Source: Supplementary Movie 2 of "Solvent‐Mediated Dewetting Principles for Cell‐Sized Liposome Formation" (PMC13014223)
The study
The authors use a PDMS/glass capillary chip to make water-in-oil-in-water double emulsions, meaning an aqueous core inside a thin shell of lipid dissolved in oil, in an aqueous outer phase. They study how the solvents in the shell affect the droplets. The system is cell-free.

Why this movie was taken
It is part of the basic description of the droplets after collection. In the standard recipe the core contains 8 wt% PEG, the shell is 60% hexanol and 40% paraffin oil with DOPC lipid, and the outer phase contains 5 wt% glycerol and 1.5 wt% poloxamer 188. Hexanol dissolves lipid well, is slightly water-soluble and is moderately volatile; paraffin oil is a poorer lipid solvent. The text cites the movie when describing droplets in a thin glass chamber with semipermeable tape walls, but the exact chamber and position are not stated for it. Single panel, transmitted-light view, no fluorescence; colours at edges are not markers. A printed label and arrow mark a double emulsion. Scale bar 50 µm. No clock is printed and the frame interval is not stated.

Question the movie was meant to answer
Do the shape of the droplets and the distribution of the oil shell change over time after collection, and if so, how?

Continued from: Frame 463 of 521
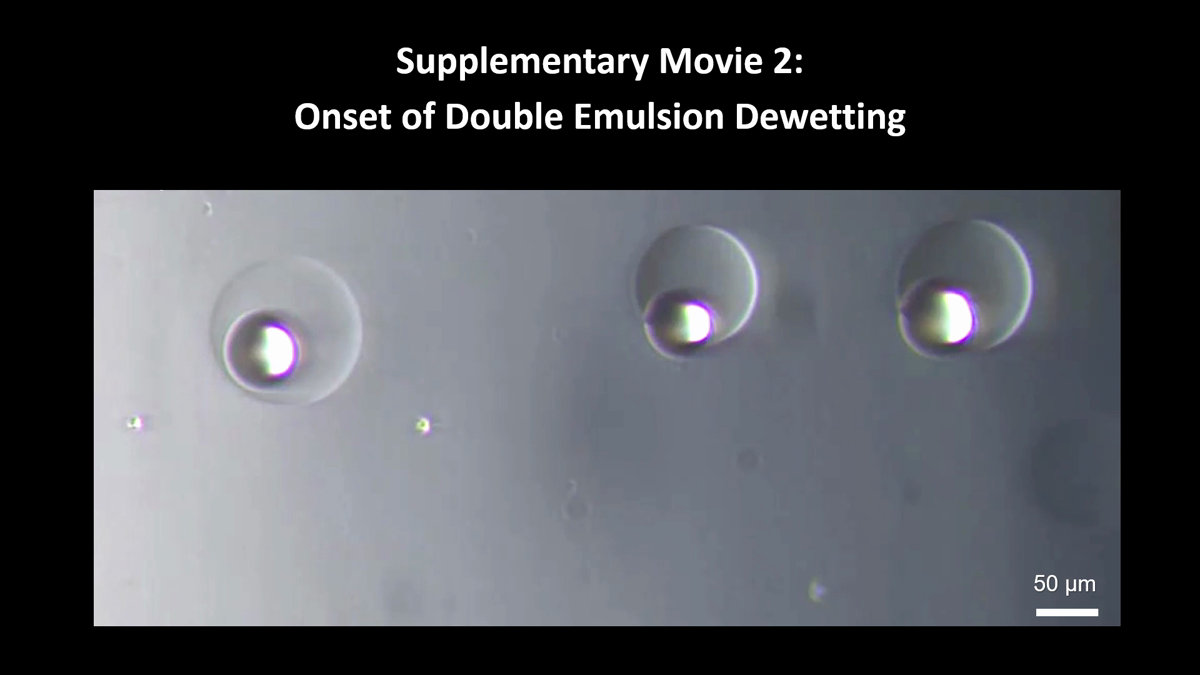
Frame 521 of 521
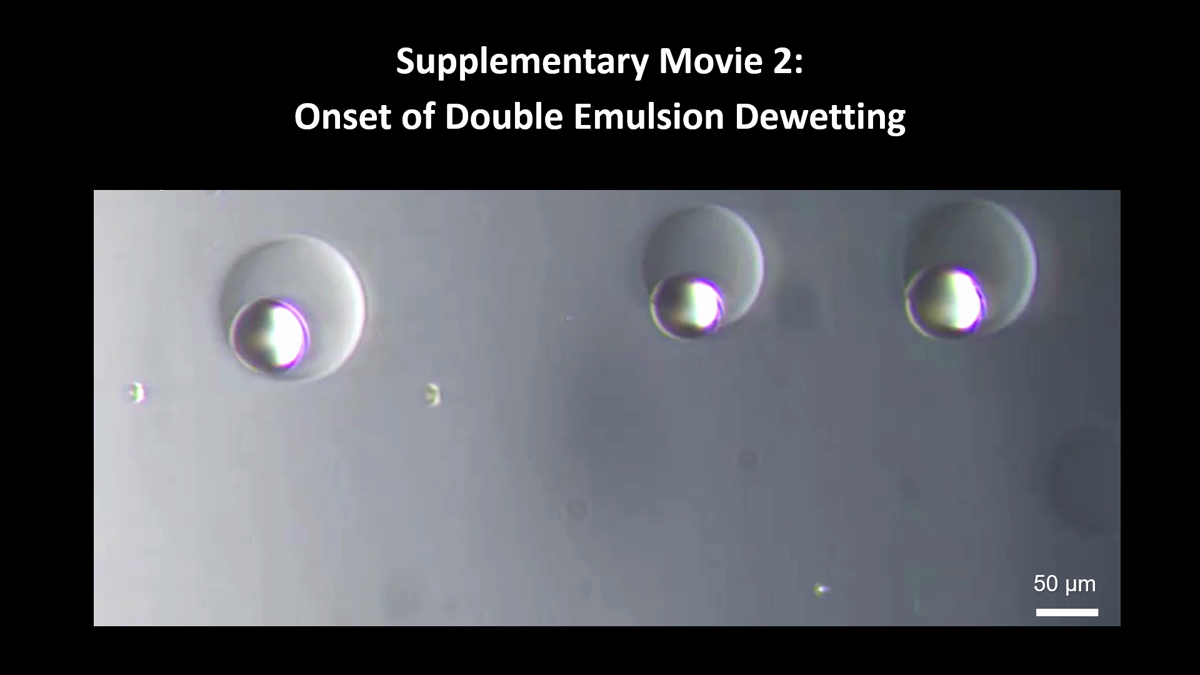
The three liposomes hold their partially dewetted state to the end: each core stays round, and each oil pocket keeps roughly 60–65 µm across without detaching. This supports a balance of interfacial tensions, although slow hexanol loss may continue unseen. Flow probably carries everything along. The specks travel somewhat farther than the liposomes, yet every pocket keeps close to its own core, mildly supporting attachment.

The pocket rims sharpen from about frame 500 while the core edges of the two earlier liposomes soften, so the pocket edges probably lie at a different depth from the core equators. The newest pocket shifts a few micrometres toward its core's edge, from settling or refocusing.

For the authors' question, shape and oil distribution do change: after an unpredictable wait, each shell opens locally, sweeps its oil aside and gathers it into one pocket. DOPC monolayer adhesion after solvent loss probably drives this, but no bilayer is resolved, and full oil release is not seen.

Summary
The droplets are cell-free liposome precursors: PEG-containing aqueous cores wrapped in a hexanol–paraffin oil shell carrying DOPC. All three stay round and closed at first, while hexanol probably leaves unseen, making the oil a poorer lipid solvent so that the two DOPC monolayers attract each other. Each droplet then dewets in the same two stages. A local patch opens near the rim and its front sweeps lumps of oil to the far side at roughly 2–3 µm per frame; the oil next retreats over the core into a compact pocket.

The labelled droplet opens around frames 83–89, contracts its oil from about frame 143 and stalls near frame 198. The middle droplet opens near frame 170, finishes its sweep by about frame 224 and gathers its oil by about frames 260–265. The largest starts near frame 333 and finishes by about frame 448. The cores survive: each is nearly invisible while oil covers it, then appears as a pale, round body. To frame 521, each pocket, roughly 60 µm across, stays beside or over its core, probably because interfacial tensions balance. The pale body beside the labelled droplet from the start is a separate object: it drifts the other way and is left behind.

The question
Yes, both change. The droplets begin as near-spheres with closed shells (all three until about frame 83) and end as round cores, each with one oil pocket (frame 521). Redistribution begins locally, with a small opening patch (clearest at frame 355), proceeds by a sweep while the diameter holds, and ends as oil retreats into the pocket (about frames 143–198, 220–265 and 401–448). Frame 233 shows all three states together: closed, retreating and partially dewetted.

The movie answers the question clearly for sequence and geometry, but only partly for timing and mechanism. It gives no frame interval or collection time, and neither hexanol loss nor a bilayer is seen directly; bilayer assembly is the authors' own reading in their movie description. No pocket is seen detaching.

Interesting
First, starts spread over more than 200 frames although each sweep takes only about 50–70, and the order does not follow size: the smallest goes second. This suggests nucleation-limited dewetting, perhaps set by shell thickness or defects. A related octanol system also showed widely varying waits before a rapid transition, read there as a kinetic barrier [PMC13102286], and droplets in the authors' Movie 3 also convert one after another. Moderately sure, with only three droplets here. Timing many droplets of measured shell thickness and varied hexanol content would test it.

Second, all three fronts begin near a similar side of the rim, and all three pockets end offset toward similar sides of their cores. Buoyancy alone should put a light pocket centrally on top in a level chamber, as most pockets appear in Movie 3, so chamber tilt or flow may also act here and may thin every shell on one side beforehand. Fairly unsure; rotating or tilting the chamber, viewing from the side or matching densities should move the starting point.

Third, core plus pocket seem roughly 20–35% smaller in volume than the original droplet. That could mean hexanol loss, osmotic core shrinkage or blurred edges. Low confidence; confocal stacks with separate oil and core dyes, at varied outer osmolarity or with hexanol-saturated outer phase, would separate these.

